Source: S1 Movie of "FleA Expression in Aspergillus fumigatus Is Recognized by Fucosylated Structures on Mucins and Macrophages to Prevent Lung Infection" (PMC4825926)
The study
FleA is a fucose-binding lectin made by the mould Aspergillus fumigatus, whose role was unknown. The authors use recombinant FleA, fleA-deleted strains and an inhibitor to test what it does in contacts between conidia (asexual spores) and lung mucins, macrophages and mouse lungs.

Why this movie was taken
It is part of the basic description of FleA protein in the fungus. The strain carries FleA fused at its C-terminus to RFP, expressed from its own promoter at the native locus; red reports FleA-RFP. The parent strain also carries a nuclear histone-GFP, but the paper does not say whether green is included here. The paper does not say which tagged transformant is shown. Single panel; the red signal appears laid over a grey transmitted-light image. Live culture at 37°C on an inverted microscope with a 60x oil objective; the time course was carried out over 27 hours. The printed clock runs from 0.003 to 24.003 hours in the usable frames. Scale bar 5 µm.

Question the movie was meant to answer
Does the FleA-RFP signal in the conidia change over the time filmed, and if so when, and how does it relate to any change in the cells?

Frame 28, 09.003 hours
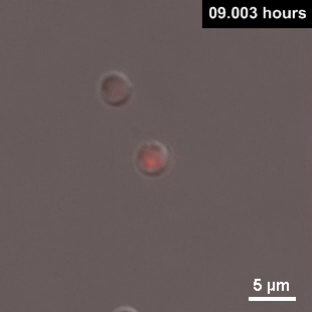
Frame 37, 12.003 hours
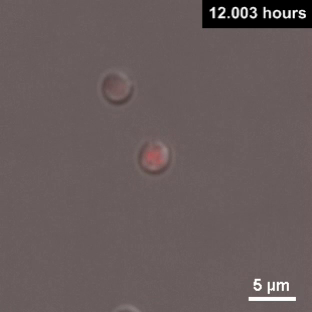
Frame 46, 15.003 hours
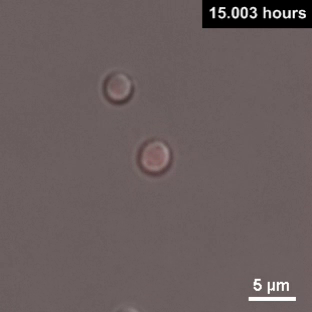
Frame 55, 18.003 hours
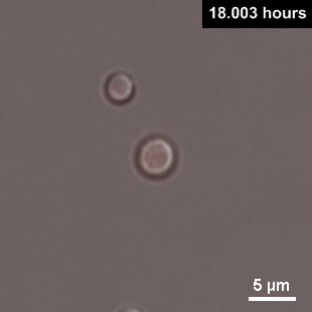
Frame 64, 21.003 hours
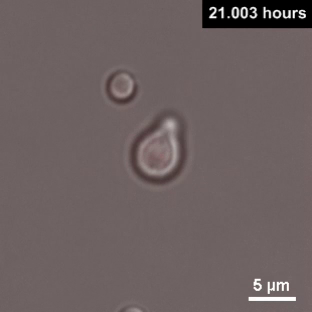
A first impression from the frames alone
FleA-RFP goes from a compact patch to a diffuse signal in the same hourly step in which swelling becomes clear. Seen: at 14 h the label is a bright central patch. At 15 h the cell is wider and the label is weak and spread through it. My earlier notes put the fall in brightest signal at about 60% and the fall in summed signal at only about a fifth, so spreading outweighs loss. The neighbour does not blur in the same step. Inference: stored FleA may be held in a compartment or in a dense, poorly mobile cytoplasm that becomes fluid as the spore hydrates, so dispersal could mark the exit from dormancy before much protein is lost. The hourly clock cannot tell whether dispersal comes before or after the first swelling, and the patch may have left the focal plane in this cell.

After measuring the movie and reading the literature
A spore's lectin patch vanishes as swelling starts
In one mould spore, a bright internal patch of a tagged sugar-binding protein disappeared within about the hour in which the spore began to swell, leaving a dim even signal, but the film cannot tell whether the protein spread out, was destroyed or left focus.

The tests that would explain this event cannot be run on the file, and the one model comparison that could be run did not decide. What is kept is narrow: in 1 of 1 swelling cells, one event.

A. fumigatus spores rest, swell, then send out a germ tube. In the one bright spore that swells here, a compact FleA-RFP patch gives way to a dim haze between clock 14 and 15 h. The smoothed peak falls 62% and the area above half-maximum rises from 152 to 528 pixels. The bright core falls 53%, outside the -21 to +11% range of 14 earlier steps. The haze persists at 16 h. In the same hour outline growth becomes clear, at four thresholds, while the neighbour hardly grows.

The claim that spreading outweighs loss fails as stated. About a third of the lost signal is found nearby, but a small background error moves this between 14 and 69%. A model that simply deletes the patch fits as well as one that blurs it. Dispersal and selective loss are therefore equally supported.

Focus also remains open. The transmitted image shifts in this step. The neighbour's label stays sharp, where shared blur would roughly halve its core, and the bright cell kept its patch through earlier shifts. But at 8-10 h, around another focus shift, the unswollen neighbour's label did dim and widen, so focus can imitate dispersal in this film. The bright cell also loosened at 13 h and re-tightened at 14 h, without clear swelling. Both speak against a strict link between dispersal and growth.

The dormant-compartment idea is weakened in this cell, because its label looks broad at 0-5 h and compact only from 6 h; coarser early encoding may contribute. It cannot be generalised, since Fig 3A shows some resting conidia with uneven, spotty RFP. Fluidity was not measured.

The paper reports the fall of FleA with swelling by cell counts, blot and this film, with stills that skip this step. In the parts read it describes no change of distribution. Precedents opened are yeast spores, whose enzyme foci become diffuse at germination, and CcpA-eGFP in A. fumigatus, which forms dots and then enters the vacuole during swelling. What is left as new is the shape and hour of the change in a single cell. Z-stacks every few minutes in many spores, beside a free-RFP strain, would settle it.

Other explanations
1. Selective loss (degradation, shedding, quenching), 0.35. For: clipped-patch model with no redistribution fits as well as blur (2.26-2.31 v 2.35); resting conidia shed FleA and swollen ones have little by blot. Against: slight gain at the rim, within background error.
2. Dispersal with some loss, 0.35. For: blur-like change, flux-conserving fit not much worse (2.79). Against: only about a third of lost signal found, range 14-69%.
3. Patch or this cell leaving focus, 0.25. For: widefield; neighbour's transmitted image shifts at this step (4.1 against usual 2-2.5); the focus shift at 9 h coincided with the neighbour's label blurring, so focus can mimic dispersal here. Against: neighbour's label did not blur at 15 h; the strong cell kept its patch through the 9 and 12 h shifts; the state persists.
4. Bleaching, lamp, compression, clipping or dilution together, 0.05. Against: neighbour falls only about 12%, red maximum 179, same in all 3 copies of each hour, diameter +5% only.

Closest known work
Nearest opened: PMC4825926 (source, passages): same protein and film; reports loss with swelling. What is left as new is only the shape and hour of the change in one cell.
PMC10118125 (opened, passages): budding-yeast spores; Acc1, Ura7 and Hsp42 foci become diffuse on germination as the cytoplasm fluidises. Same: compact to diffuse at germination. Differs: organism, proteins, many cells, biophysics measured.
PMC6168859 (opened, passages): A. fumigatus CcpA-eGFP goes from near the surface of resting conidia to dots and then the vacuole during swelling, suggesting degradation. Same: conidial fusion protein relocating at swelling. Differs: cell-wall protein, opposite direction (to dots).
PMC3858362 (opened, passages): FleA/AFL antibody staining on conidia; no swelling series seen.
PMC6200801 (opened, passages): states FleA is surface-localised on resting conidia.
PMC10644514 (opened, passages): A. niger; suggests small heat-shock proteins may re-solubilise the proteome.
PMC7825634, PMC9363317 (abstracts only): asynchronous conidial germination, consistent with the unswollen neighbour.

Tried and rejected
Grey-outline centring before 12 h failed; replaced by fluorescence centring. Dark-ring radius jumps with focus; outline area used, but it too is unstable before 12 h at high thresholds. Spreading v loss by flux: undecided (background sensitivity 14-69%). Blur v clipped-patch model: undecided, and it went against my first preference for dispersal. Stretching other hours to 15 h size: all similar (2.6-2.9), so no 'return to the early state' claim. Shared defocus in this step: disfavoured by the neighbour, though the neighbour did blur at 8-10 h. Early low-bitrate encoding as cause of the broad 0-5 h label: distinct colour levels 32-33 at 4-5 h against 43-46 at 6-14 h, so the compaction at 6 h may be partly encoding. Red halo at 18-19 h: probably overlay, not claimed as shed FleA. Searches of titles and abstracts gave no FleA redistribution report.

